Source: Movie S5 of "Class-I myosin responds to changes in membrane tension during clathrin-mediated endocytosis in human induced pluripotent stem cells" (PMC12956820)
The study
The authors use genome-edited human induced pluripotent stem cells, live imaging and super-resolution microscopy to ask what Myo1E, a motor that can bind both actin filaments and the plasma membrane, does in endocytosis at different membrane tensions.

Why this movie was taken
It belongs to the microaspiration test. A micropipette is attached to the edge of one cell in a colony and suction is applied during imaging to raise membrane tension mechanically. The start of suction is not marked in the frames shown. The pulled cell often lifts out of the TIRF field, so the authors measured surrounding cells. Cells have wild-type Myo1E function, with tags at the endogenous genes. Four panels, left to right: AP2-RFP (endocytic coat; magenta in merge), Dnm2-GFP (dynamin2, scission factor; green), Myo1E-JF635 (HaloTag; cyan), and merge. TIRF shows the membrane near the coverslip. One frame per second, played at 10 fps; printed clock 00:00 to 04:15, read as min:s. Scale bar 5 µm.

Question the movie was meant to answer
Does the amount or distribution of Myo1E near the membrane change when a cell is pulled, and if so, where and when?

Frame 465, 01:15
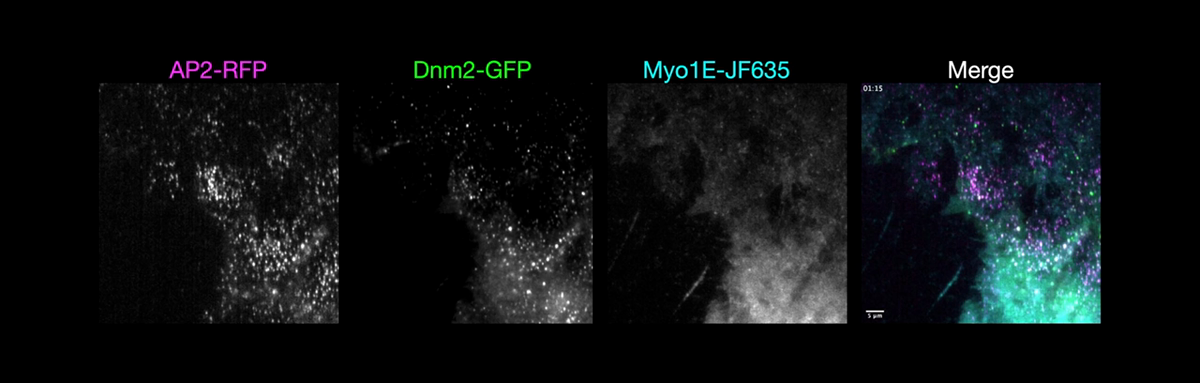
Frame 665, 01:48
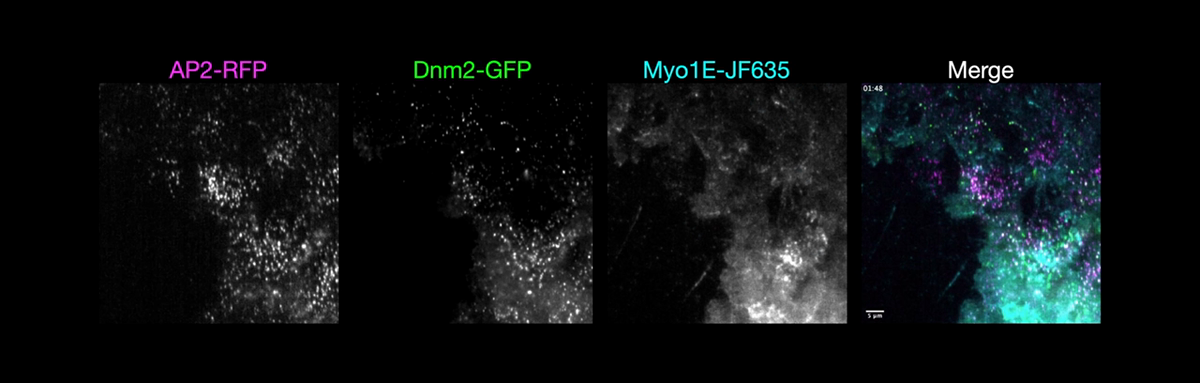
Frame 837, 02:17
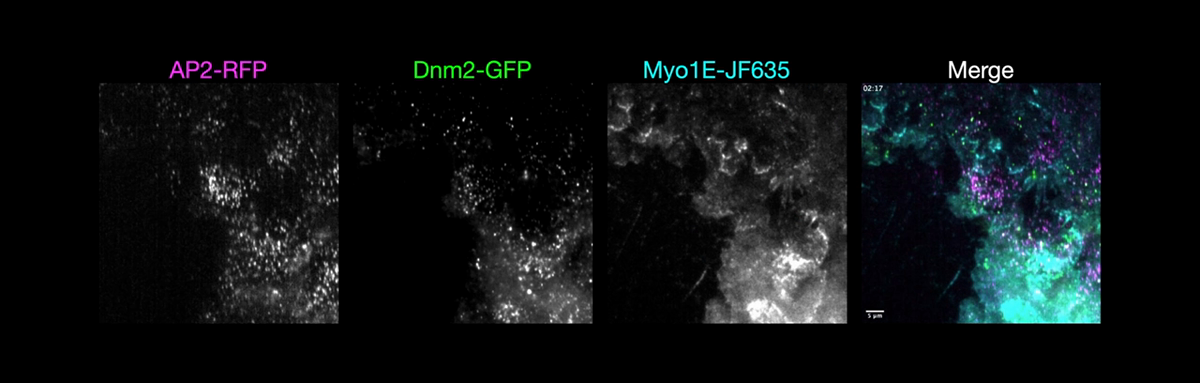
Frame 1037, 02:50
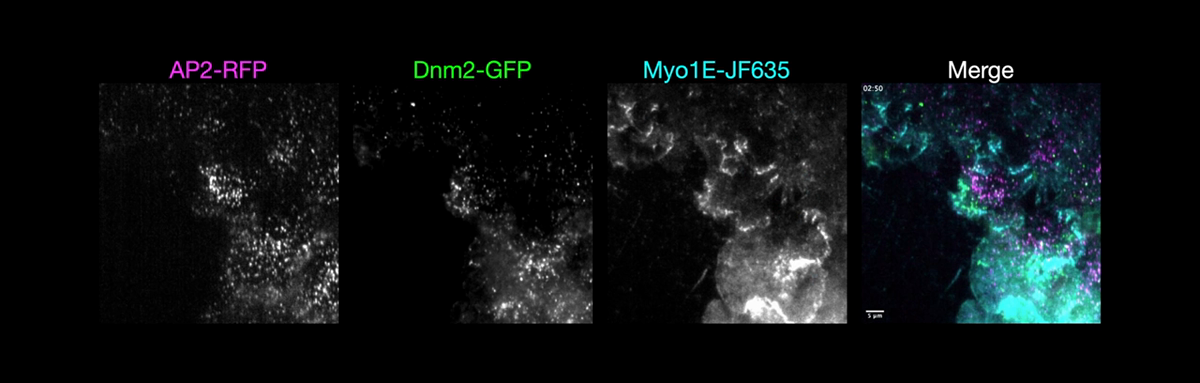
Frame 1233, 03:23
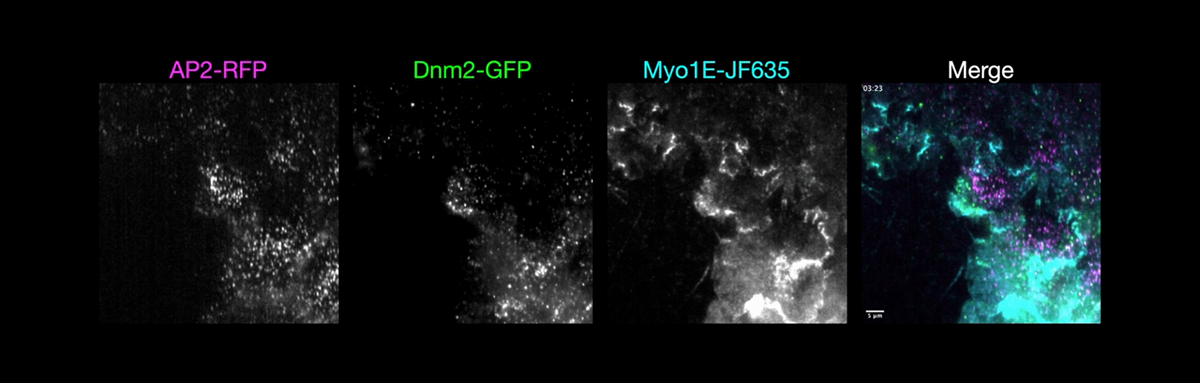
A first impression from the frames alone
Myo1E and dynamin2 clusters lacking AP2 resemble podosome-like or ventral actin structures. Seen: fine Myo1E spots merge into a patch, gather coarse dynamin2 spots mostly without AP2, then condense into a branching band joined to an arc, over about two minutes. Established knowledge: in other cells both class-I myosin 1e and dynamin2 are found at podosomes or invadosomes as well as at endocytic sites. Inference: pulling or release may induce a ventral, actin-rich adhesion or ruffle structure in stem cells, a destination for Myo1E separate from clathrin coats. Actin and adhesion proteins are not labelled, so the identity is a guess.

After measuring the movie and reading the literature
After pulling, AP2-free dynamin gathers with Myo1E
In one cell near the pulling pipette, dynamin2 spots in a patch on the underside went from mostly sitting on AP2 coat sites to mostly sitting with the motor Myo1E without AP2, and a second pulling movie shows AP2-free dynamin2 spots where Arp2/3 builds up, but one unpulled movie shows a weaker version too.

What the data cannot show comes first. S5 has no actin or adhesion label and no unpulled control of the same field, so cause and identity are inferred. The test for pulling-specificity came out against it: the 300 mOsm movie shows a weaker version.

The first reader's observation stands. In one patch of one cell, two thirds of dynamin2 spots sit on AP2 before frame 390 (chance 17%). From about frame 530 Myo1E spots appear, merge and cover about 64 um2 by frame 1150-1252, and AP2 coincidence falls to 18-21%, near chance, while the number of AP2 spots holds. Around dynamin2 spots AP2 signal drops from 102 to 13 grey levels and Myo1E rises from 4 to 28. The change partly reverses late. Whole-field channel alignment stays at zero offset.

Elsewhere it is less uniform. Of five regions gaining most Myo1E with enough spots, three fall, one is zero throughout and one rises from 5 to 65%. Overall these regions fall from 44 to 17%, against 45 to 40% in mid-gain areas; 4.2% of displaced masks fall as far, which is borderline. In S4, the only other pulling movie, regions gaining most ArpC3 fall from 67 to 21%, in two of two evaluable regions and more than in any of 143 displaced masks. That result depends on a panel-shift correction and comes mainly from the left half. The 300 mOsm movie falls 64 to 46%; the two 75 mOsm movies rise or stay flat.

One tempting claim fails. AP2 sites carrying dynamin2 become fewer in S5 both inside and outside the Myo1E regions (50 to 33%, 48 to 27%). AP2-free dynamin2 is therefore added locally; it is not shown to be taken from neighbouring coats.

Best reading: an actin-rich boundary, ruffle or lamella structure under the cell, carrying Myo1E and AP2-free dynamin2. A podosome is possible but not favoured: no rings, short spot tracks, and a patch that runs into boundary arcs.

The paper reports Myo1E at boundaries and non-CME puncta; Fig. 3C shows these patches, and Fig. 3B,D and S3 plot only Myo1E or ArpC3 intensity. Earlier work places Myo1E in clathrin-unrelated Arp3 puncta and dynamin at ruffles and podosomes. What is left as new is their joint, AP2-free gathering in live stem cells after pulling. The deciding step is to count AP2-free dynamin2 across the authors' full set of pulled cells, with an actin label and an unpulled control.

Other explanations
1. Podosome- or invadosome-like adhesion (about 15%). For: in-place, centre-peaked Dnm2/Myo1E spots without AP2; Myo1E and dynamin are both known there. Against: no core-and-ring pattern; Myo1E spot tracks have median 9-15 s, 95th percentile 30-45 s (cut short by merging), short against minutes expected of podosomes (established knowledge); the patch merges into a band joined to boundary arcs. Untested: adhesion markers, degradation.
2. Fold, neighbour overlap or focus change as main cause (about 12%). For: shapes change, the lobe thickens. Against: in the patch AP2 falls while Dnm2 and Myo1E rise, and the spot partner changes. A fold may still bring in the structures.
3. Misregistration or movement between channels (under 3% in S5, perhaps 10% for part of S4). S5 whole-field peak stays at zero offset; in the patch zero or 1 px where the correlation is not weak. In S4 the local offset is steady in time in each quadrant, but the correction is a linear fit.
4. Bleaching or bleedthrough (under 3%). AP2 peak number holds in the patch; strong ArpC3-JF635 bands have no matching Dnm2 bands.
5. Endosomes or clathrin-independent carriers with Dnm2 (about 5%). No marker; not excluded.

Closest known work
PMC3863413 (opened, passages), nearest for Myo1E: Myo1E at lamellipodial tips and in stationary puncta with Arp3 and beta3-integrin, not linked to clathrin endocytosis. Differs: spreading cells, not pulled; no Dnm2 at these puncta in the passages read.
PMC3857171 (opened, passages), nearest for dynamin: states dynamin associates with actin comets, circular dorsal ruffles, podosomes and invadopodia, and is essential for v-Src invadosomes. Differs: transformed fibroblasts, no pulling, no Myo1E in the passages read.
PMC7177449 (review, opened, passages): cites Ouderkirk and Krendel 2014 for Myo1E in the invadosome core.
PMC12956820 (source, opened): same movie, non-CME Myo1E puncta; not the Dnm2 change.
PMC10173786 and PMC7070051 (openings only): lamellipodia-like protrusions at epithelial junctions; podosome-like adhesion with Dab2/clathrin endocytosis.
Krendel 2007 (Myo1E interacts with dynamin) seen only as a reference in a check.
Left as new: endogenous Dnm2 and Myo1E gathering together without AP2 in live stem cells after pulling, followed in time.

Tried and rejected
Local loss of Dnm2 from AP2 sites (claimed in my first draft): dropped, because it falls as much outside the gain regions. Pulling-specificity: dropped, because S6 drops too. Misregistration in S5: rejected. A patch2 correlation at offset (7,-8) is probably one bright object (inference). S4 first looked uncoupled everywhere (14%): a panel shift, corrected. First S5 tile test gave NaN, not used; tile tests in S6, S7, S9 found no relation between coupling change and third-channel gain (Spearman 0.02, 0.00, 0.08). 75 mOsm movies did not repeat it. Myo1E spots themselves coincide with AP2 near chance throughout, so they did not lose AP2. Podosome rings: none found, limited by 0.28 um pixels. S1 was not analysed. Searches for tension-driven AP2-free dynamin2 and ventral lamellipodia gave no direct match.

